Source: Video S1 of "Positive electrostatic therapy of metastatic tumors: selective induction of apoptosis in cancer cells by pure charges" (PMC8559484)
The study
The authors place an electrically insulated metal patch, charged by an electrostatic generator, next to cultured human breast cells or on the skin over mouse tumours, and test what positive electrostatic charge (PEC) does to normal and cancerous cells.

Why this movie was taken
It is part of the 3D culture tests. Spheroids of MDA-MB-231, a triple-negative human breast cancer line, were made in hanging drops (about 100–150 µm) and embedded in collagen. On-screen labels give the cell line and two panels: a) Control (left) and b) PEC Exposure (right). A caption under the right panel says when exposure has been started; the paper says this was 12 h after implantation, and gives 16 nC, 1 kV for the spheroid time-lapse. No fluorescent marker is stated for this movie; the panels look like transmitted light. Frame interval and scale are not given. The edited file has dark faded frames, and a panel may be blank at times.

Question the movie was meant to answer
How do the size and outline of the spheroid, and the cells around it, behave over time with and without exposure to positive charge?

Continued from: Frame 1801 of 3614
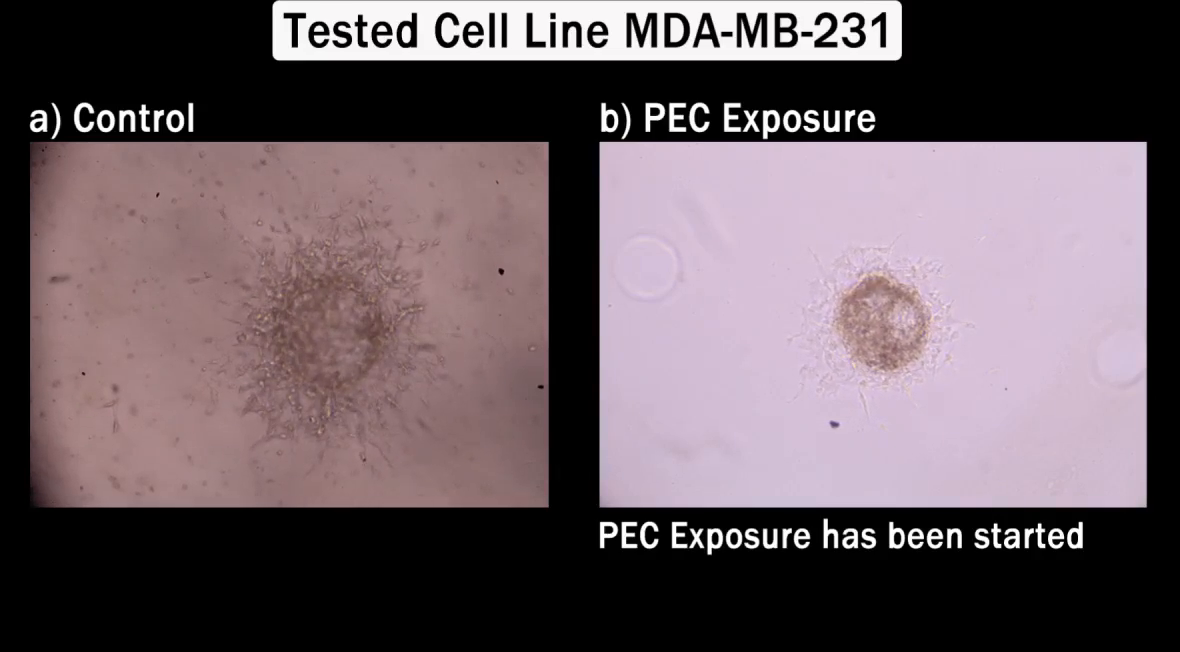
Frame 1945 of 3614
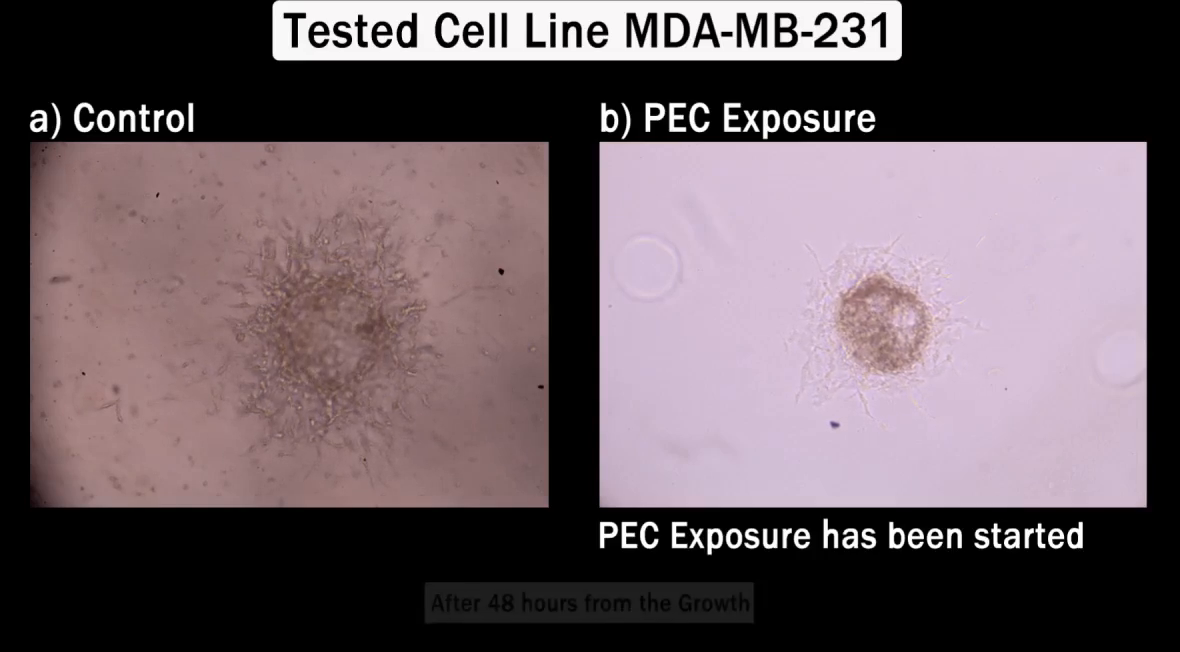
The PEC spheroid's cells are still invading at the 48 h label, about a day after exposure was announced, so charge has not arrested them. The ball stays compact, while strands above it, toward the control and below become straighter and more distinct, some reaching slightly farther. The lower strand is clear again, so its earlier fading was probably focal rather than withdrawal. Cells probably keep their integrin grip and lengthen along fibres under tension, although sharper focus could exaggerate this. Paler patches inside the ball are better defined, but cell loss, rearrangement and optics cannot be separated.

The control cells keep advancing too: the dense fringe gains about a quarter of the ball's starting radius, roughly twice the gain of the PEC halo. On the side facing the PEC panel, one long, faint, slender process appears well beyond the fringe and persists, perhaps an elongated cell following a fibre, or one drifting into focus.

If playback is even between the 24 h and 48 h labels, this stretch covers only about 4 h, so small gains are expected and do not by themselves show inhibition.

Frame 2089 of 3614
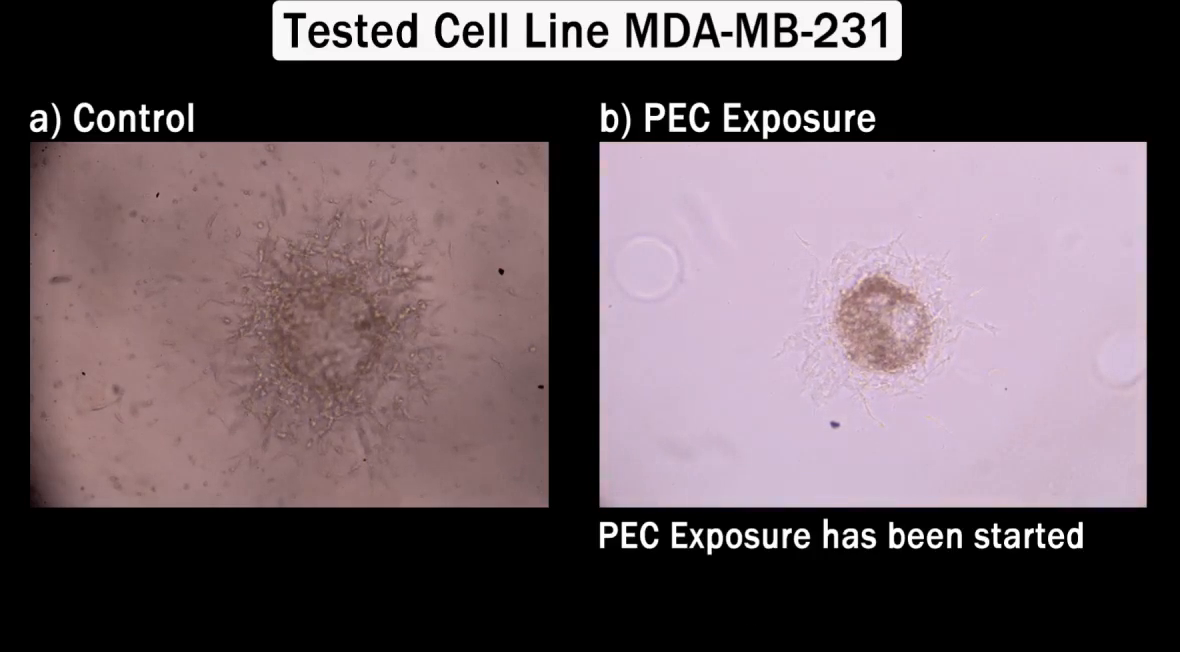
The PEC spheroid's cells are still invading after the 48 h label, and the clearest gain is on the side facing away from the control. There a kinked, forked strand reaches farther out, mostly early in the stretch, then creeps on and persists. The halo on the control-facing side and below becomes a slightly denser mesh, while the lower strand holds its length. Cells therefore can still form and keep adhesions to collagen under the announced exposure, probably through integrins and actomyosin. The slender piece at the upper margin toward the control looks separate from the ball, perhaps an elongated cell that has left.

The ball keeps its size and closed outline. Its pale patches change shape, which could reflect cells rearranging or leaving, but focus could do the same.

The control front makes little clear advance. Its rounded bodies stand out more and its long outer process fades, probably a focus change rather than cells rounding up or retracting. Charge still shows no arrest or reversal, though a slower rate cannot be excluded.

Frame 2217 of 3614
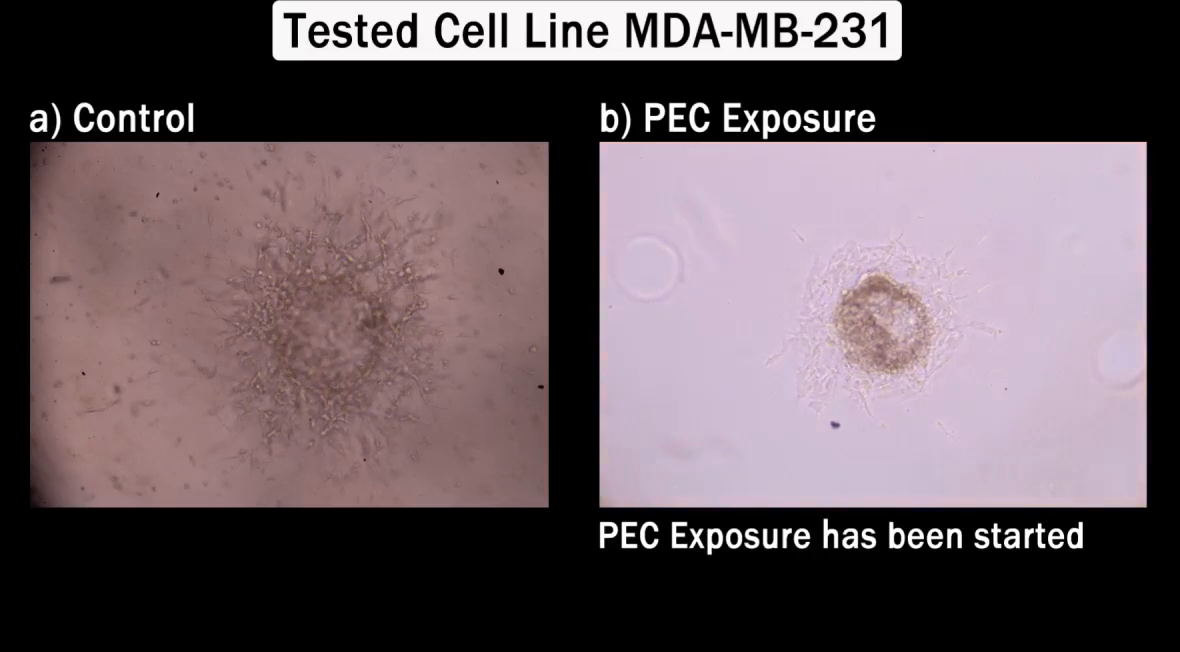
The PEC spheroid's cells keep invading slowly under the announced exposure, mostly by thickening the mesh around the ball rather than pushing its front outward. The halo becomes slightly denser, especially above and toward the control. The forked strand facing away from the control gains little further reach, and the lower strand holds its length. Slender pieces persist beyond the fringe near the upper margin and below, consistent with a few elongated cells having left the ball, though thin links to it could be out of focus.

The ball keeps its size and closed outline while its pale interior regions gradually broaden and partly join around a darker band. Cells leaving, rearranging or dying could each thin the core, but the changing illumination weakens this evidence.

The control keeps its broad, branched fringe with no clear net advance. Its upper branches sharpen as its core blurs, probably a focus change. Charge still causes no visible arrest or withdrawal, and with both fronts advancing little, slowing cannot be judged.

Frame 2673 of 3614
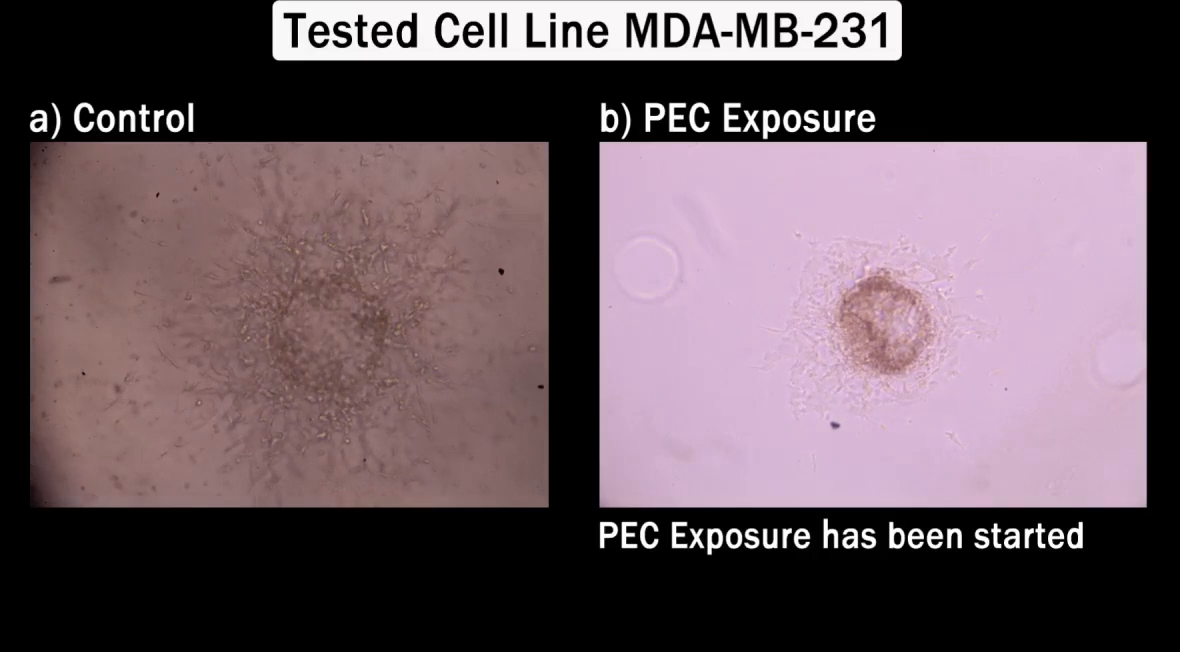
The PEC spheroid's escaped cells begin to lose their elongated shape, while the control cells keep advancing. Beyond the upper, control-facing halo, an isolated spindle-shaped cell draws in its long process and shortens to a compact body. Another below the ball replaces its spindle with short stubs. Each changes at its own time while nearby material stays sharp, so focus does not explain it. The shortening takes many hours if playback is even between labels, which is slow for mitotic rounding. Weaker grip on collagen, actin collapse or early death could each do this; in other work, blocking a collagen site makes MDA-MB-231 cells rounder and less migratory (PMC12869615).

The halo stops widening, and in the second half its cells shift less from moment to moment, changing from an interlaced mesh toward shorter pieces. The long lower strand fades early, by withdrawal or focus. The ball keeps its closed outline.

The control strands reach farther, most clearly below and on the side away from the PEC panel, and outer cells stay motile. Its core increasingly looks like a dark ring around a paler centre, as expected if cells leave it. This is the first real divergence under charge, although the earlier PEC lag and possibly unmatched panels remain.

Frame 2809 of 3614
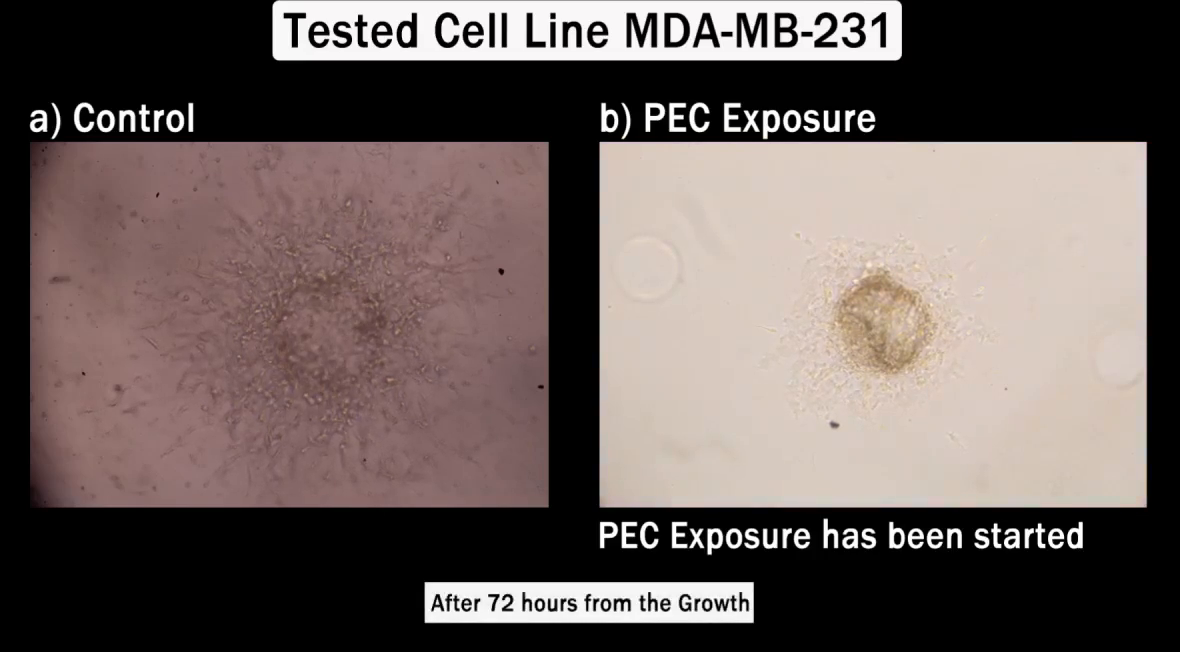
The PEC spheroid's cells continue to round up as the 72 h label appears, about two days after exposure was announced. The isolated cell beyond the upper, control-facing halo is now a compact sphere with no process, and it became so before the abrupt tint change, so lighting did not create the shape. It has been shortening for hours without splitting, which argues against rounding for division. Many halo cells look similarly granular, although the tint change makes fine threads harder to judge there. The forked strand facing away from the control blurs into small pieces and the halo gains no ground. Loss of adhesion, actin collapse or cell death could all produce this, and nothing here reports which.

The ball neither shrinks nor breaks up and keeps its pale interior cleft. The tint change is too sudden for medium acidification and is probably a lamp or camera change.

The control cells hold a broad fringe whose front gains little, but many outer cells still change position or shape. A similar front therefore hides a difference: the control remains the more active culture.

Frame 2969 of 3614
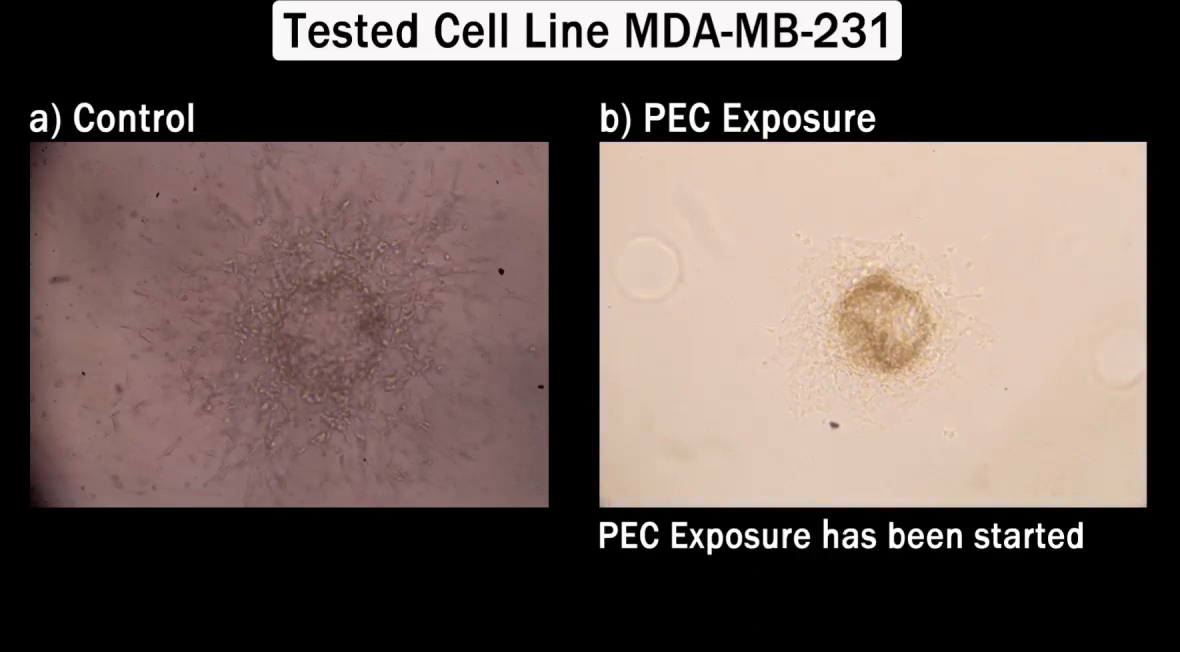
The PEC spheroid's cells have now become much less motile. Over about an hour at a time, hardly any part of the halo shifts, whereas roughly a third of the control's outer fringe does. More isolated cells lose their spindle shape: one above the ball, away from the control, contracts toward a compact body, and the one below becomes a knobbly cluster. The halo keeps its reach because cells stay where they stopped, not because they are seen to push or pull. Some fine threads and at least one slender strand with a bright tip remain, so rounding is incomplete, and softer optics leave many halo cells unresolved. The ball keeps its closed outline. The tint shifts and reverses, supporting a camera or lamp cause rather than medium acidification.

The control cells keep moving outward, with strands reaching slightly farther and cell-like bodies spread through a broad zone around a softened core.

The contrast fits an arrest of migration in the PEC culture, through lost adhesion, failed actin dynamics or death. Because the panels may not be matched, charge is a plausible cause, not a proven one.

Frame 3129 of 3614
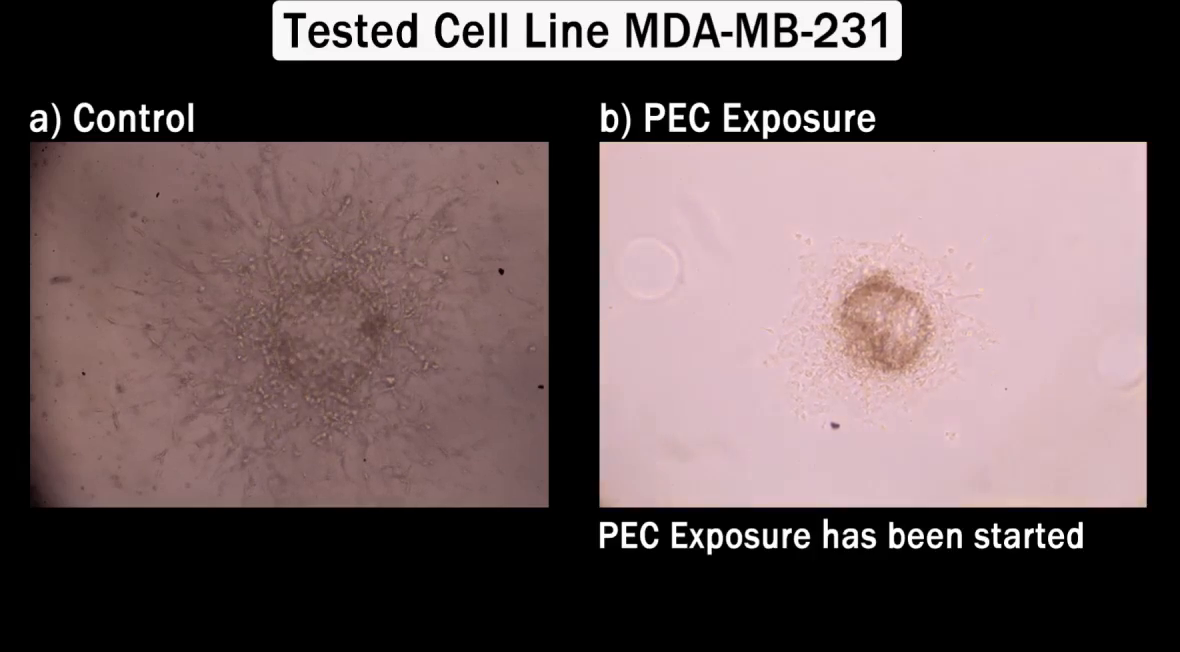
The PEC spheroid's cells remain almost motionless while the control keeps spreading. The halo and its outlying bodies hold their positions, and the isolated cells above and below the ball are now compact, without their earlier long processes. Within the halo, fine threads again look shorter and more granular. Focus and tint may affect that texture, but they cannot explain why the separated cells changed shape one by one and then stayed put. Such lasting rounding is unlike division and fits lost grip on collagen, a failed actin machinery or dying cells. The ball keeps its closed outline and pale interior, and its internal texture also hardly shifts, so reduced activity is not confined to cells that left.

The control cells still migrate: strands reach farther above and on the side away from the PEC panel, and much of the outer fringe changes within about an hour. Upper strands sharpen while lower ones fade, so some local gain is focal.

The PEC plateau therefore reflects near-arrest, not merely slow migration over a short stretch. Charge could cause it, but different culture conditions could too.

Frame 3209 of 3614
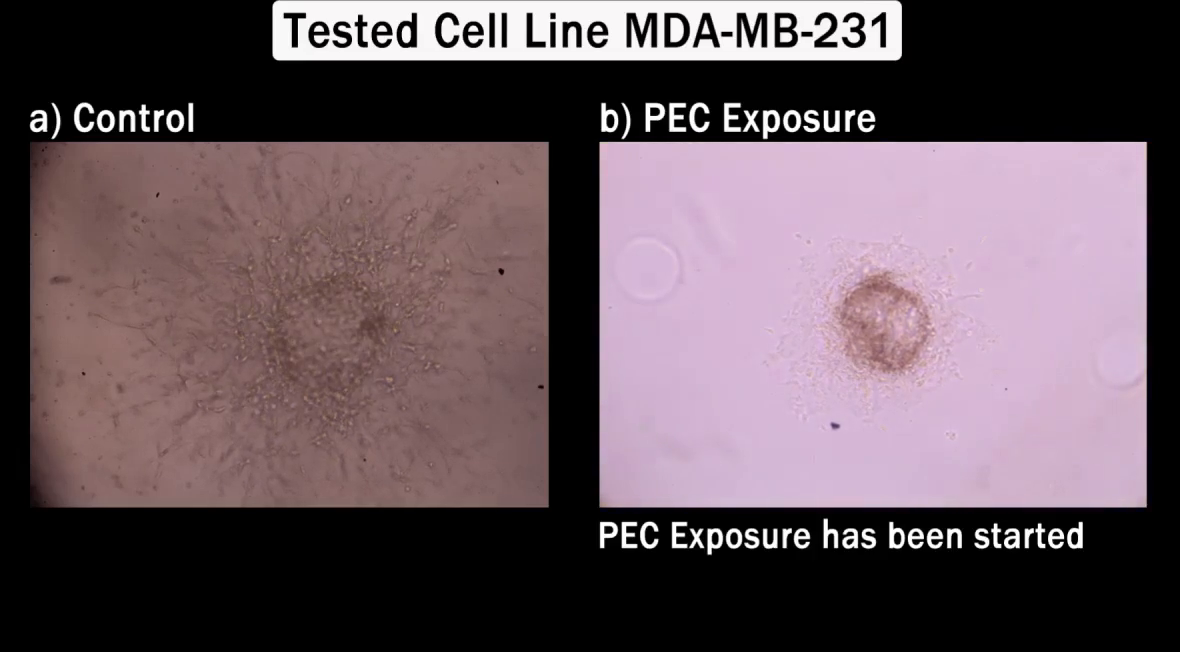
The PEC spheroid's cells still show almost no movement. The compact bodies above, below and beside the ball stay in place without regrowing long processes, and the halo and ball keep their outlines. Some fine threads within the halo become easier to trace on the side facing away from the control. Focus and lighting can change the look of these threads, but the isolated cells' lost spindle shape does not come back with them, so their rounding was real. The still position of the cells does not show active adhesion, since collagen can hold rounded or dead cells just as well.

The control cells remain motile and spread farther, most clearly on the side away from the PEC panel, although refocusing may add to the apparent gain. Rounded bodies and long strands surround a core that again reads as a darker ring with a paler centre.

The comparison continues to fit an arrest in the PEC culture rather than a pause shared by both spheroids.

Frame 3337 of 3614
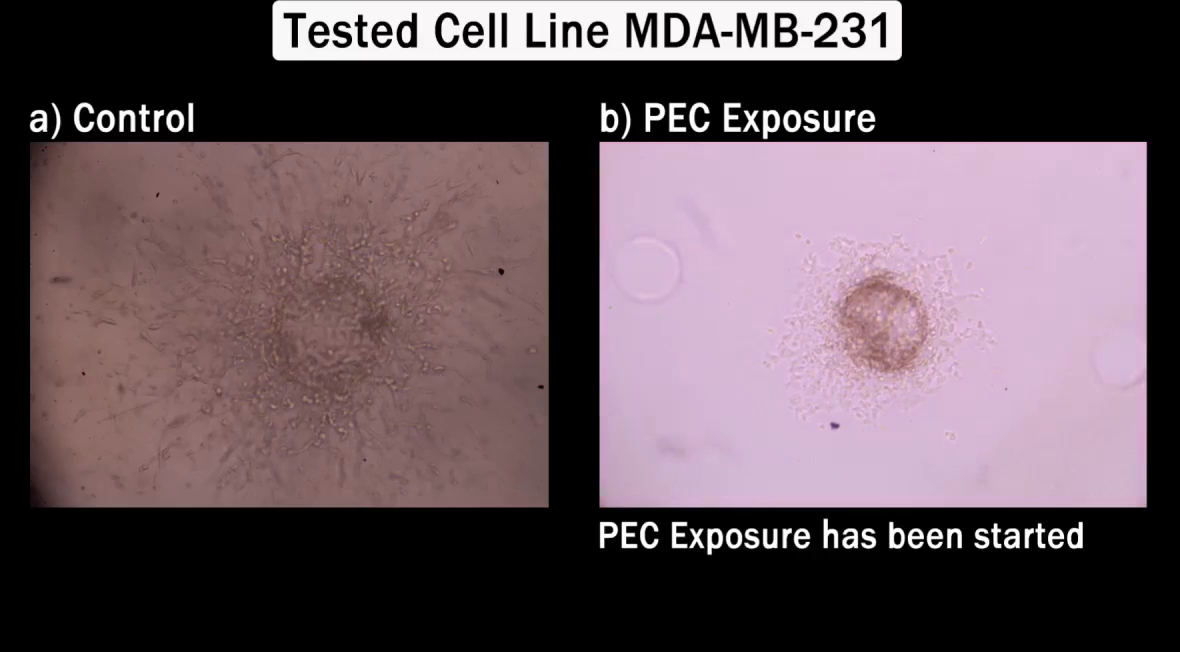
The PEC spheroid's halo increasingly resolves into separate, compact bodies that hardly move. The outlying cells stay round and in place, the halo gains no reach, and the ball keeps its closed outline. At the end, short bodies become distinct along the upper margin and on the control-facing side. A stationary dark speck beside the halo does not sharpen with them, so the cells may really be condensing, although a focus change at their own depth remains possible. Either way, many cells have left the ball as individuals and now lack the long processes seen when the halo was advancing. Persistent rounding without movement fits detachment from collagen or death better than active migration.

The control cells remain far more widely dispersed and keep changing position and shape, although their front gains little here. Their rounded bodies stand out while outer strands and the core's dark ring soften together, which is probably a focus change.

The difference is therefore in cell activity as well as spread. The PEC lag before exposure does not itself explain a later loss of movement, but it warns that the two cultures were not identical.

